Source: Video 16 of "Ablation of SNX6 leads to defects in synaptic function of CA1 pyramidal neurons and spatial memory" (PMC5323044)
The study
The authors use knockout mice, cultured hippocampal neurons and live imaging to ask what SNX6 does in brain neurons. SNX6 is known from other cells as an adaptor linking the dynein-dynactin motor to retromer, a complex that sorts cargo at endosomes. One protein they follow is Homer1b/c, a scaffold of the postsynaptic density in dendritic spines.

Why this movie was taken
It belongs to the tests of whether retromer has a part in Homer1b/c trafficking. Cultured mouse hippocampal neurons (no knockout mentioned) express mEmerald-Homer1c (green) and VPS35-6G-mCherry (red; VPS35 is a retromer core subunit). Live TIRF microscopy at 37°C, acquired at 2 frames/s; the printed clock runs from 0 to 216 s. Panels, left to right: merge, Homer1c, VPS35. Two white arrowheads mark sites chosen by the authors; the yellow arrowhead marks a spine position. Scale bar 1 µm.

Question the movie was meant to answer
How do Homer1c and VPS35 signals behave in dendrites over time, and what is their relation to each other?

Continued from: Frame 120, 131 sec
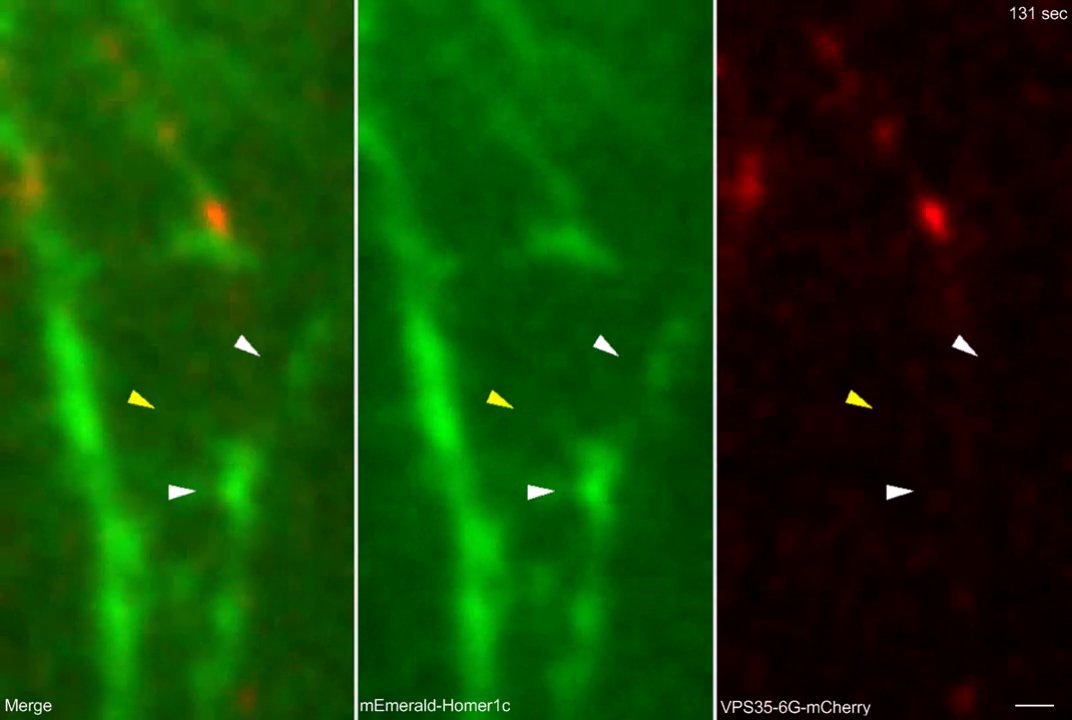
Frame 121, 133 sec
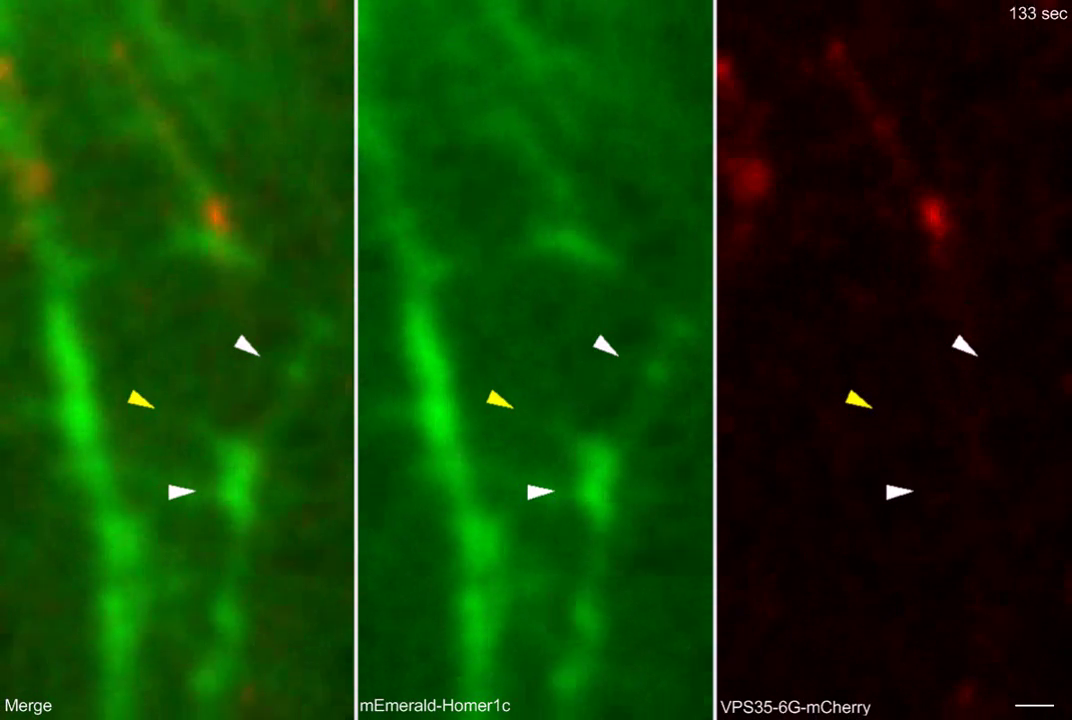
VPS35 can be traced as a thin, almost continuous line for about 5 µm along the process, from the parked endosome back to the distant VPS35 punctum. The line is at least as strong at 132 s and was traceable earlier, so it shows a dim VPS35-bearing structure along this process rather than a tubule that has just shot out. Long retromer-bearing tubules, or several small carriers on one microtubule track, would both fit. The rear spot appears as a weak bead within the line. The endosome itself stays put and dims a little along with other VPS35 signals.

Its lower end meets the edge of the upper Homer1c patch, with faint VPS35 continuing beyond it. That is close contact, but the patch only thins and does not move, so shared transport is still unproven.

At the fork, Homer1c is broader and brighter, with a faint strand toward the yellow-marked protrusion. A small Homer1c spot sharpens in the upper arm near the white arrowhead, perhaps a local cluster. Neither has a distinct VPS35 punctum.

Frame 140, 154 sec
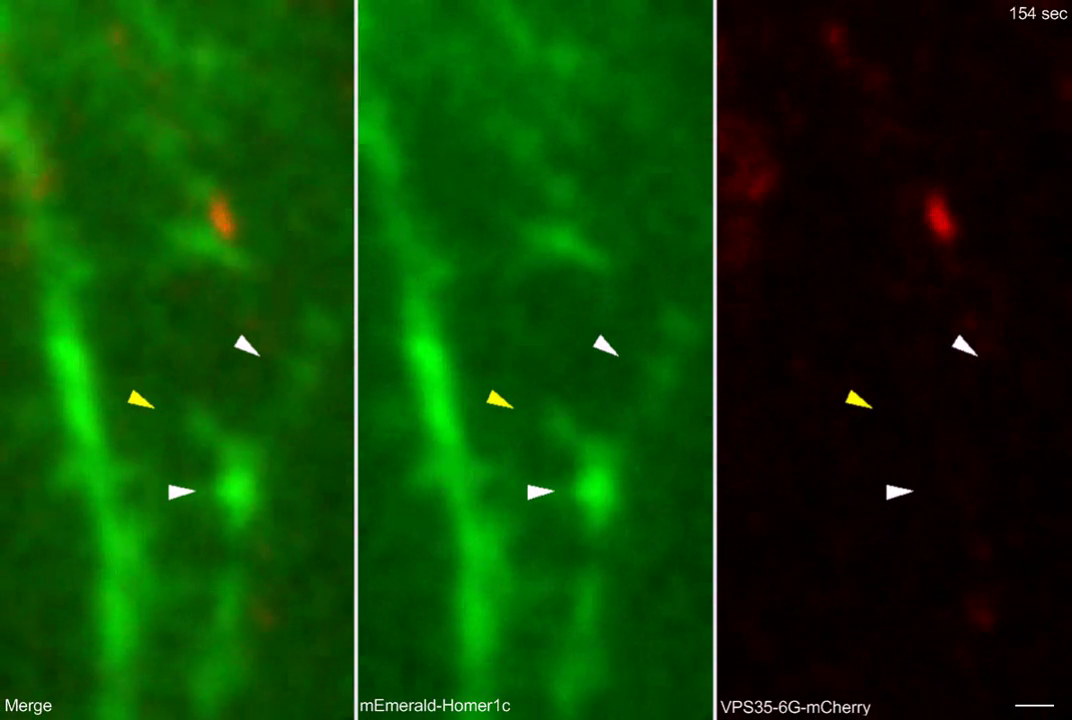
The parked VPS35 endosome holds its place while the dim VPS35 line behind it weakens. The line is still traceable at 138–142 s but has roughly halved by 150 s, whereas the endosome is among its brightest at 144–152 s and has not moved. Tubule membrane may have been drawn back in, though carriers leaving the process or TIRF depth changes are possible. The upper Homer1c patch also holds its place, so contact still brings no shared movement.

At the fork, Homer1c draws together beside the lower white arrowhead while a branch toward the yellow-marked protrusion strengthens from 144 s and is distinct by 154 s. Local Homer1c flow into the protrusion fits, as does a shape change, and no distinct VPS35 accompanies it.

Lower down, a VPS35 spot advances about 1.7 µm toward the fork, mostly after 147 s, probably as a motor-driven carrier. It lies slightly beside the Homer1c-filled process, and Homer1c at its position does not rise as it passes, so no Homer1c spot moves with it.

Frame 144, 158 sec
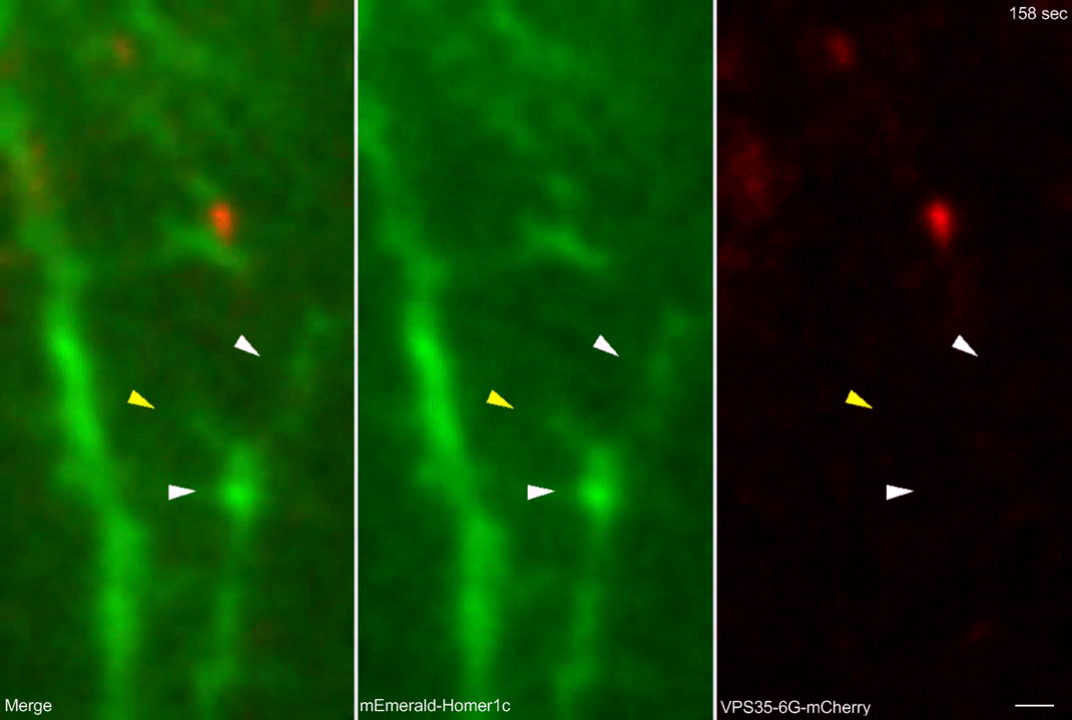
The VPS35 endosome stays anchored beside the upper Homer1c patch. It looks longer at 157 s and more rounded at 158 s, with a short taper toward the patch, but so brief a change could be a tubule moving in and out or simply TIRF and detection flicker. A faint VPS35 spot is seen again about 2.6 µm behind it at 157 s, the same place as around 121–131 s. That recurrence favours a dim, nearly stationary endosome or a preferred tubule site over a departing carrier. The Homer1c patch holds its place.

At the fork, Homer1c stays concentrated beside the lower white arrowhead, but its branch into the yellow-marked protrusion thins and fades, so the supply seen at 154 s has not built a stable pool there. No distinct VPS35 is at either site.

Lower down, the VPS35 spot stops advancing, ends about 0.5 µm back and dims, while Homer1c beside it narrows into a thin strand. The two still show no shared movement.

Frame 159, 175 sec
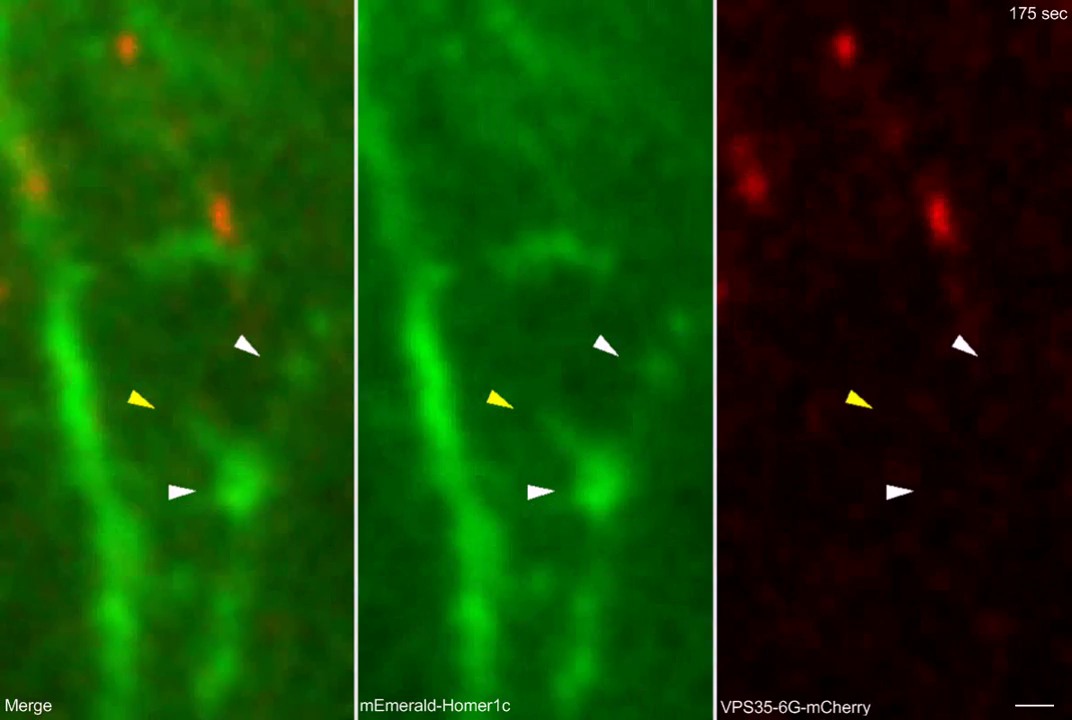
A VPS35-bearing carrier in the lower process reverses and runs out of the imaged field, while Homer1c at the fork spreads without it. The VPS35 spot that had advanced toward the fork backs away about 1.6 µm between 158 and 166 s and reaches the lower edge of the field by about 168 s. Advance and return along one track fit bidirectional motor transport. Homer1c beside it stays a strand, with no spot moving along.

At the fork, Homer1c broadens into a larger rounded mass with little change in its total, so existing Homer1c is probably being rearranged rather than added. Its branch toward the yellow-marked protrusion is back by 161 s and persists, so the fading at 158 s was only brief. In the upper arm, Homer1c resolves into small spots by 175 s, without matching VPS35 puncta.

The parked VPS35 endosome stays put, and faint VPS35 remains about 2.7 µm behind it, supporting a stationary second structure. The upper Homer1c patch dims slightly and spreads into an arch as the thin Homer1c connection toward the thick dendrite, faintly present all along, becomes brighter. Its Homer1c may be spreading into that protrusion, or the protrusion may be settling closer to the coverslip; no VPS35 moves along it.

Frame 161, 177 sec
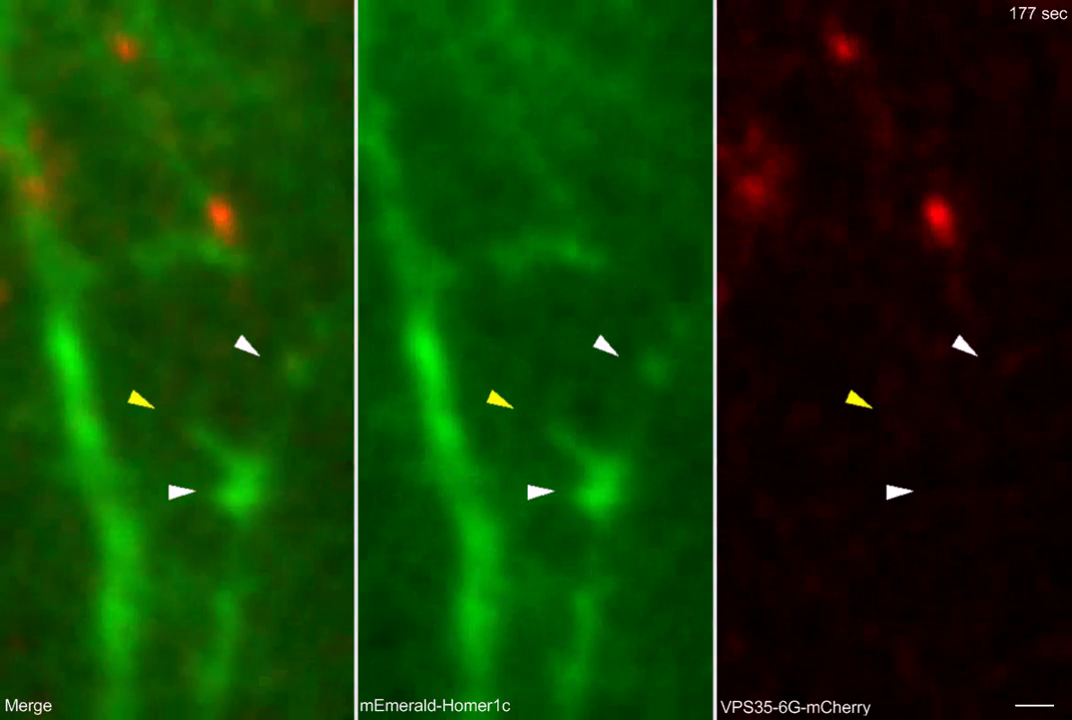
A Homer1c spot in the upper arm may now have retromer membrane beside it, but the evidence is one faint frame. Of the two Homer1c spots there, the one farther from the fork fades by 177 s while the nearer one, by the upper white arrowhead, holds its place. A weak VPS35 speck appears at about that spot, absent a second earlier and barely above background. A small carrier arriving from the VPS35 tail would fit, but so would flicker, and only joint movement in later frames would separate them.

The parked VPS35 endosome becomes shorter and rounder without moving. Its tail past the Homer1c patch weakens at 176 s and is faint again at 177 s, while the spot behind it blurs into a streak, consistent with tubules being remodelled around an anchored endosome. The Homer1c arch stays in place.

At the fork, Homer1c tightens slightly and its branch toward the yellow-marked protrusion persists, so that extension is holding, still without distinct VPS35.

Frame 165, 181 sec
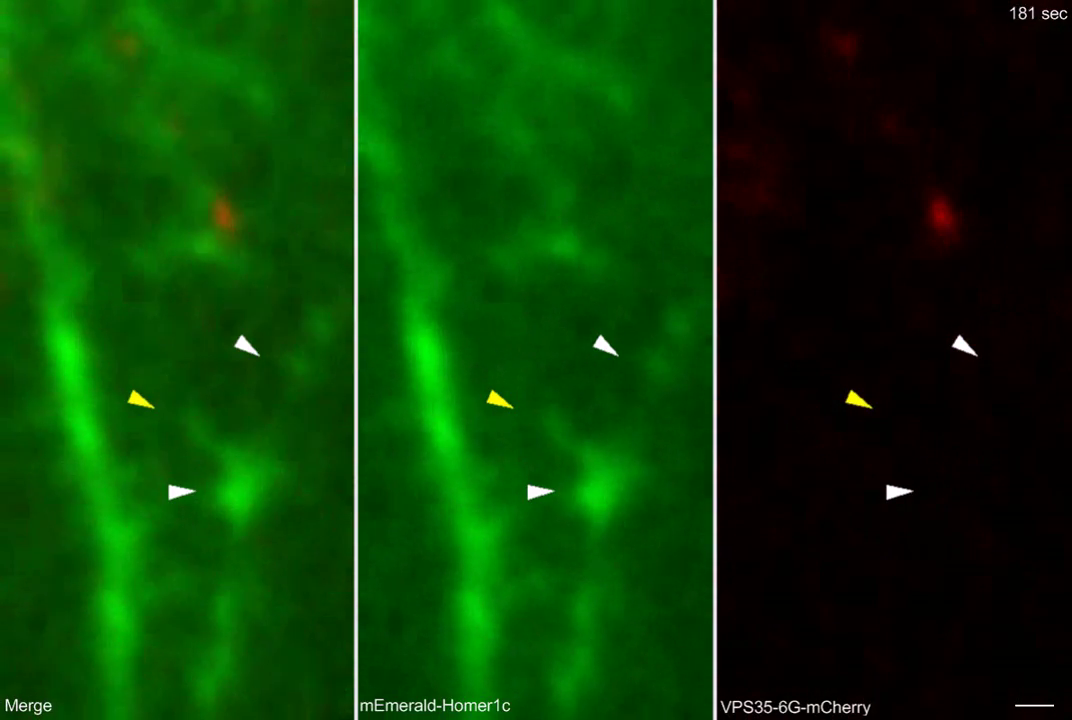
The parked VPS35 endosome stays anchored. At 178 s VPS35 can be traced nearly 2 µm past the upper Homer1c patch toward the upper white arrowhead, and it is weak again a second later. A retromer tubule extending and retracting could look like this, but weak VPS35 has recurred along this line, so second-scale detection flicker is as likely. The dimming at 181 s hits all VPS35 structures together, so it is not membrane loss. Faint VPS35 about 2.6 µm behind the endosome again supports a stationary second structure.

The VPS35 speck beside the upper-arm Homer1c spot does not last, while that spot spreads into a faint streak and then two weak patches. The possible pairing at 177 s therefore gains no support from joint movement.

The Homer1c arch connects most clearly to the thick dendrite at 179 s and less so by 181 s, when Homer1c is brightest at the end nearest the endosome. At the fork, Homer1c persists without distinct VPS35, although its branch toward the yellow-marked protrusion thins.

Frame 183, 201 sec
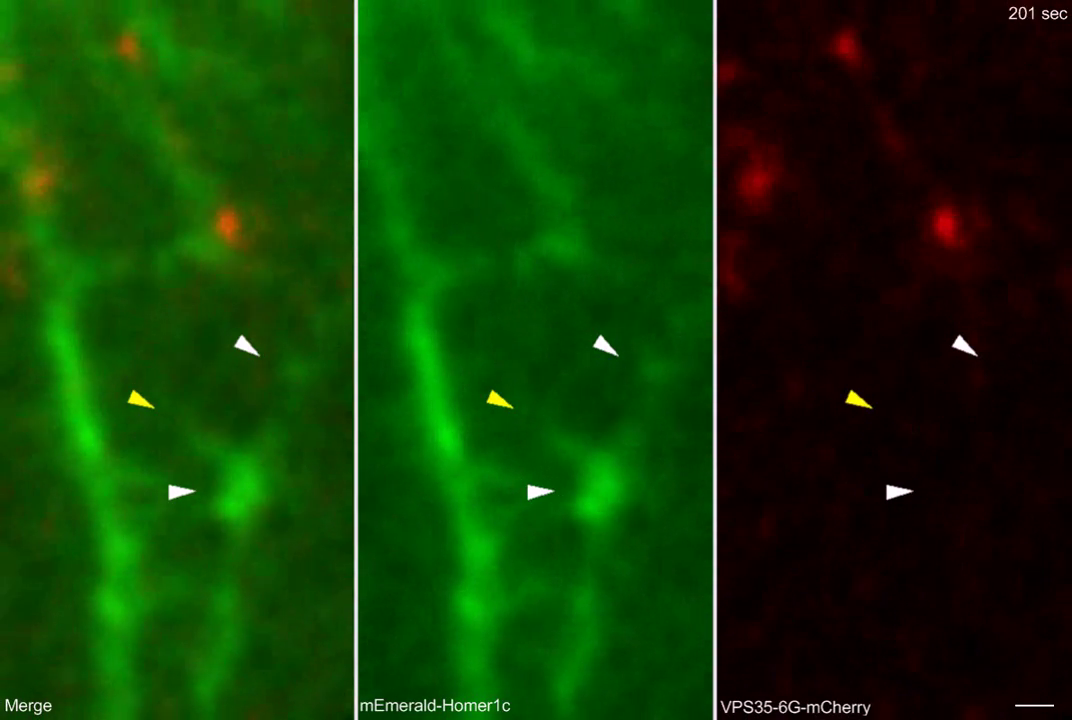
The VPS35 endosome remains anchored beside the upper Homer1c patch for another 20 s, ending only about 0.25 µm from its starting position. VPS35 brightens again at both distant puncta and beside the thick dendrite, supporting the view that the 181 s dimming was shared. Behind the endosome, the dim second VPS35 structure is still present and lies a little closer, about 2.3 µm away by the end. Weak signal beyond the patch carries no sustained spot forward.

The thin Homer1c bridge between the upper patch and the thick dendrite is now clearly brighter than it was early on, while the patch itself has lost about a quarter of its Homer1c. Homer1c may be spreading from the patch along this fine protrusion, or the protrusion may have come closer to the coverslip. The patch may therefore be a head-like accumulation on a long process from the dendrite. VPS35 does not travel along it.

At the fork, Homer1c narrows around 191 s, spreads into a Y by 195–198 s, then draws together beside the lower white arrowhead. Its extension toward the yellow-marked protrusion weakens by the end, so Homer1c there remains unstable. This local remodelling still has no distinct VPS35 partner.

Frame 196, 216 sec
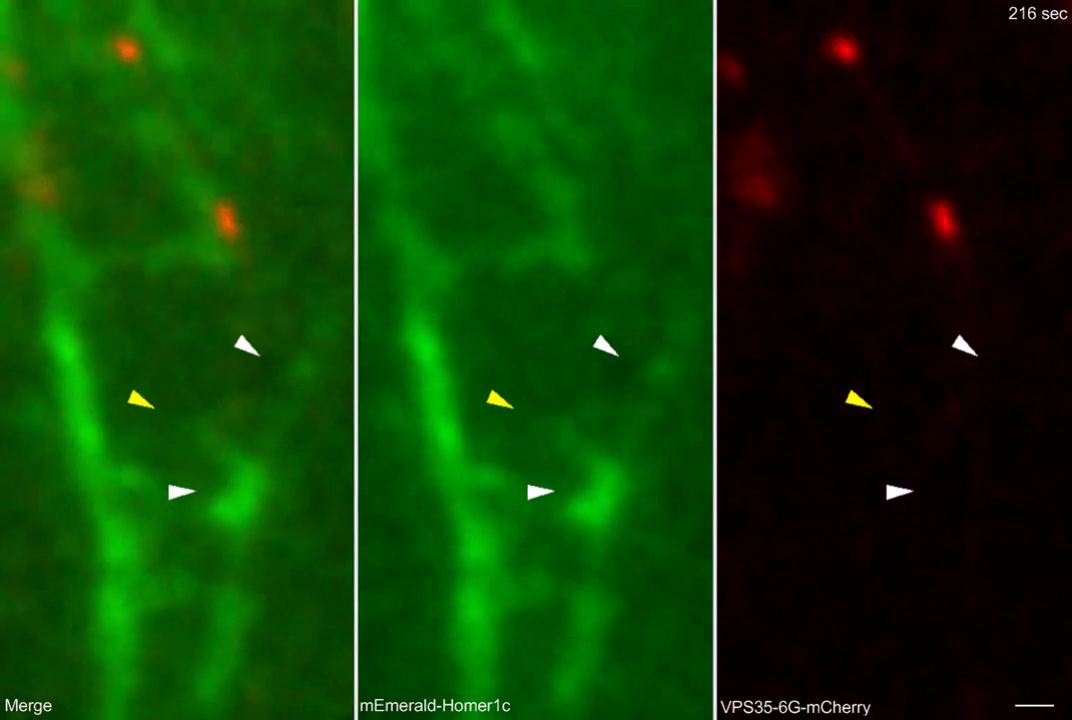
Retromer and Homer1c finish the movie as they began, on largely separate structures with different dynamics. The VPS35 endosome stays anchored, shifting less than 0.2 µm while it alternates between elongated (204–211 s) and compact (214 s) shapes. The dim VPS35 structure about 2.3 µm behind it persists, and a weak tail shows past the upper Homer1c patch at 214 s. Dim VPS35 seems to line one slender track, which lies about 1 µm from the upper arm and slightly beside the process below the fork, so retromer and the moving Homer1c clusters may have used neighbouring neurites. The Homer1c bridge to the thick dendrite persists throughout, clearest around 206 s, so it is probably a stable fine process rather than a moving carrier.

At the fork, Homer1c goes from a Y at 204–206 s to a narrow bar at 208–211 s, sends a strand toward the yellow-marked protrusion at 214 s, then thickens beside the lower white arrowhead with that strand faint. No lasting spine pool forms, and no distinct VPS35 appears there.

Over 216 s, two Homer1c clusters moved micrometres without visible VPS35, and VPS35 carriers moved without a Homer1c spot. That argues against VPS35 carriers as the vehicle for the Homer1c movements seen here, without excluding rare or dim ones, or those beyond TIRF depth.

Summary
Homer1c is a cytosolic scaffold that must reach spines from the dendrite shaft, while VPS35 marks retromer on endosomal membranes. Here Homer1c fills the thick dendrite and thin processes and also forms clusters, whereas VPS35 stays in a few puncta joined by a very dim line along one slender track. In the first 8 s, one VPS35 endosome leaves a stationary Homer1c patch and runs about 1.7 µm, probably motor-driven, then parks. It later returns in small steps to the patch's edge, where it touches the patch without moving it. A dim second VPS35 structure separates behind it by about 115 s and then hardly moves.

Homer1c moves differently. A cluster in the upper arm shuttles, then runs about 2.5 µm into the fork at 37–43 s, up to about 0.7 µm/s, and the fork brightens as it arrives. There it shifts by up to 1 µm and keeps reshaping to 216 s. A second, smaller cluster travels about 4 µm the other way, past the fork, at 106–117 s. Homer1c toward the yellow-marked protrusion is clear early, fades by about 140 s and returns at 154 s without building a lasting pool. In the lower process, VPS35 carriers advance about 1.5 µm at 115–117 s, and again by 155 s before reversing out of the field.

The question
Homer1c and VPS35 have largely separate distributions and separate movements. Both Homer1c runs (37–43 s and 106–117 s) have VPS35 no higher than background along their paths. The VPS35 runs (0–8 s, 115–117 s and 144–168 s) carry no visible Homer1c spot. The parked endosome touches the upper Homer1c patch (0–3 s, and again from about 124 s), yet the patch is not carried along, and the possible pairing in the upper arm at 177 s does not last. The movie therefore argues against retromer carriers as the vehicle for the Homer1c movements seen here. One field, dim puncta, TIRF's shallow depth and the large diffuse Homer1c pool leave rare co-transport possible. VPS35 may also lie in a neighbouring neurite, and retromer's function was not perturbed.

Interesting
1. Homer1c clusters run in both directions without visible VPS35. A motor-driven carrier of another kind is likely, and the scaffold PSD-95 depends on the kinesin KIF5 to reach dendrites (PMC6873588). I am confident of the runs and of the missing VPS35 signal, but not of the carrier. Imaging Homer1c with early-endosome, SNX6 or motor markers, plus acute nocodazole, would test this.

2. The dim VPS35 structure stays about 2.3–2.8 µm behind the parked endosome from about 120 s on. It could be a tubule tip, a budded carrier or a second stationary endosome. I am fairly sure it persists, because it remains when neighbouring frames are averaged, but not of its origin. Faster super-resolution imaging with a membrane marker would show whether the two are joined.

3. A thin Homer1c bridge links the upper patch to the thick dendrite from the start. It brightens after about 160 s as the patch loses about a quarter of its Homer1c. Homer1c spreading along a fine protrusion, or the protrusion moving closer to the coverslip, are both possible. I am fairly sure of the signal changes, but unsure that the two structures join. A cytosolic fill with a membrane marker, 3D imaging and FRAP would separate these.

